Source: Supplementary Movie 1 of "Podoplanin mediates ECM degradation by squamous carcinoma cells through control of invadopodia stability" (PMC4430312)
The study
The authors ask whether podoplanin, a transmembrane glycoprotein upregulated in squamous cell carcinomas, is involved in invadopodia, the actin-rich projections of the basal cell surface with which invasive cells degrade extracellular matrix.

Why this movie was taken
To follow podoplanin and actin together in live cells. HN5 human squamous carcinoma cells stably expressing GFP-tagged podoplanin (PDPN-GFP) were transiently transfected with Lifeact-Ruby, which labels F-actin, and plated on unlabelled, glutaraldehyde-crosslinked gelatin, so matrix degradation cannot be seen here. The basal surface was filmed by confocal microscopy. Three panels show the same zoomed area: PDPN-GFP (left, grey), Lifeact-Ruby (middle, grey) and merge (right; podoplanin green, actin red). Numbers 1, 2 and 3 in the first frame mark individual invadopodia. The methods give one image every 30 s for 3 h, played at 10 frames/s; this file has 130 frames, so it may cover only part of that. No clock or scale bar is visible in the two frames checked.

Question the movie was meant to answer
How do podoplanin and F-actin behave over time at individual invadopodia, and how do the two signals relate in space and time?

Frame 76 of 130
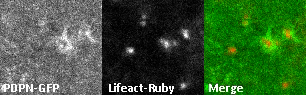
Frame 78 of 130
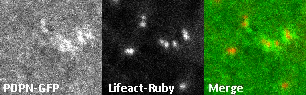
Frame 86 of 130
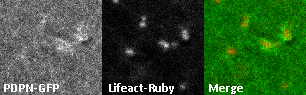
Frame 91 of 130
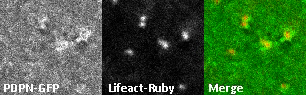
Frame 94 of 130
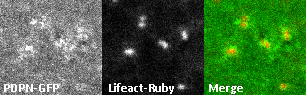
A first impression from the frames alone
A podoplanin-poor, actin-poor hollow opens where a side core had just disassembled. Seen: a small Lifeact core sharpens between the pair at about frames 76-85 and is gone by 89. It is not seen there again in the sampled frames. A dark hollow then covers about the same place at 111, 115, 118, 126 and 130, with low Lifeact background as well. Before that, the same spot carried repeated side cores (around 30, 37 and 56-59). The satellite spot beside the neighbour (frames 1-8, 23-26 and 34) also lies close to the area that darkens from about frame 72. Known: invadopodia can remove matrix beneath them. Inference: an extinguished core may leave a pit or weakly adhesive patch over which the membrane later loses contact, so the hollow would record past activity and explain why no new core forms there. The earlier gap between 2 and 3 has no clear prior core, so this would not explain every hollow. Chance overlap in a crowded region is a real alternative.

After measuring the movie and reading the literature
Dark hollow opens beside, not on, lost core
In one field of one cancer cell, dark gaps lacking both the membrane marker and actin open between neighbouring invadopodia, but 6 of 7 such gaps begin and are darkest where no actin core had been detected before, so the late gap cannot be read as the footprint of the small core that vanished nearby about 20 frames earlier.

What cannot be settled comes first: no file here joins actin, podoplanin and labelled matrix, and none has depth. So neither a pit in the gelatin nor lifting of the membrane is shown.

The first reader proposed that a small actin core beside invadopodium 3 dies and that a podoplanin-poor, actin-poor hollow then opens where it stood. Both ingredients exist. A side core recurs at one place and is last detected at frame 86. A hollow reaches 80-119 px in several later windows, whereas none is found in the opening frames. Podoplanin falls to about 0.45 of the surround and Lifeact below the 5th percentile of distant surface, with control boxes flat. Loss of both suggests, without proving, that membrane and cytoplasm locally left the optical plane.

The link between the two is not supported. Of seven dark episodes, six, including the large late one, have no earlier core detection within 4 px of where they begin or are deepest; the seventh has a single detection at frame 2. Only 6.6% of late dark signal lies on the former side core and none on a second former site. Late podoplanin at the former core, 0.99, matches sites at equal distance from the main cores, 0.97. The fall comes about 20 frames after the core ends, and dimming nearby preceded the last core, at 71-74.

Some measurements lean the other way. In frames 109-119 Lifeact at the former core is lower than at 87% of matched sites, so the hollow does reach it. Ring 3 may mask an earlier podoplanin loss. Only two former sites could be tested.

The hollows lie mostly between neighbours: 78% of dark voxels occupy the 2-3 and 3-neighbour corridors, 16% of the area, in five of seven episodes; two episodes lie elsewhere. This grouping was made after seeing the data, in one field.

Movie 2 shows podoplanin over labelled gelatin. Dark pixels are commoner over cleared gelatin (0.50% against 0.09%), which could favour matrix loss, or be ordinary podoplanin-free cores. Median podoplanin there is not reduced, and the clearest abandoned track is about as dim as intact gelatin beside it. Movie 3 has actin alone.

The paper's passages read do not mention the gaps; Fig. 4a shows faint unmarked ones, and Figs 2, 5, S1 and S2 do not address them. The nearest opened paper, PMC4377574, shows membrane entering gelatin under active invadopodia. What remains is a modest description: transient dark corridors, cause unknown.

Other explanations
1) A former core leaves a pit that later loses contact (first reader). For: no core is detected at the site after 86; Lifeact there drops below most matched sites in 109-119. Against: 6 of 7 episodes without prior core; PDPN overlap equal to matched sites; lag of about 20 frames; satellite site never dark. Caveat: two former sites only; a pit wider than the 3-4 px windows, or cores off the focal plane, would be missed. Probability 0.15. 
2) Matrix removed sideways by the persistent neighbouring invadopodia, then membrane lifts. For: in Movie 2, dark pixels 0.50% over cleared gelatin, 0.13% near, 0.09% far; strongly dark pixels 2.5% of fresh and 6.6-7.7% of old cleared area, against 0.8% at random sites. Against: much of this may be podoplanin-free actin cores (no actin channel); median podoplanin over cleared gelatin is not reduced (1.44 fresh, 1.05 old); the abandoned track (P 28-35) is about as dim as intact gelatin beside it (P 33-37). Untested in Movie 1. Probability 0.2, compatible with the main reading. 
3) Focus, bleaching, display artefact. Against: local, both channels, controls flat. 0.05. 
4) Podoplanin only drawn into adjacent rings. Against: Lifeact background also falls; but in the 2-3 gap at frames 30-46 the Lifeact fall is weaker (14 vs 20). 0.15.

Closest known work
Nearest opened: PMC4377574 (passages), CLEM of A375 melanoma: membrane at the base of active invadopodia invades the thin gelatin layer. Same: local basal-membrane shape at invadopodia. Differs: active cores, fixed cells, no gaps between cores or after core loss. 
PMC4430312 (opened): same movie; rings and oscillations, no hollows. PMC10006204 (opened, passages): disassembly sends Pyk2/cortactin to nearby focal complexes; no void in passages read. PMC4103095 (opened, keyword search, no match). Reviews PMC7593604, PMC3157727 (opened, passages): nothing on hollows there. PMC8346040: abstract only. From memory, untested: older EM of invadopodia in deep ventral invaginations, which would make such gaps ordinary; checks did not find it. 
Left as new: only the description of transient dark corridors in one field.

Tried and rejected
Drift correction. Core detection with main cores as positive control. Dark-area detection with early frames and far field as negative controls. Overlap with random and distance-matched sites: thresholded pair test p 0.24-0.87, weak because two sites and a strict cut; continuous PDPN test shows no excess; continuous Lifeact test leans the other way in 109-119 (13% as low) but not in 120-130 (34%). Episode-by-episode prior-core count added on review. Movie 2 by age since clearance and by gelatin state; Movie 3 viewed. My earlier wish to read 'no new core after 86' as inhibition is dropped: up to 12 core-free frames occurred before and only one site is concerned.

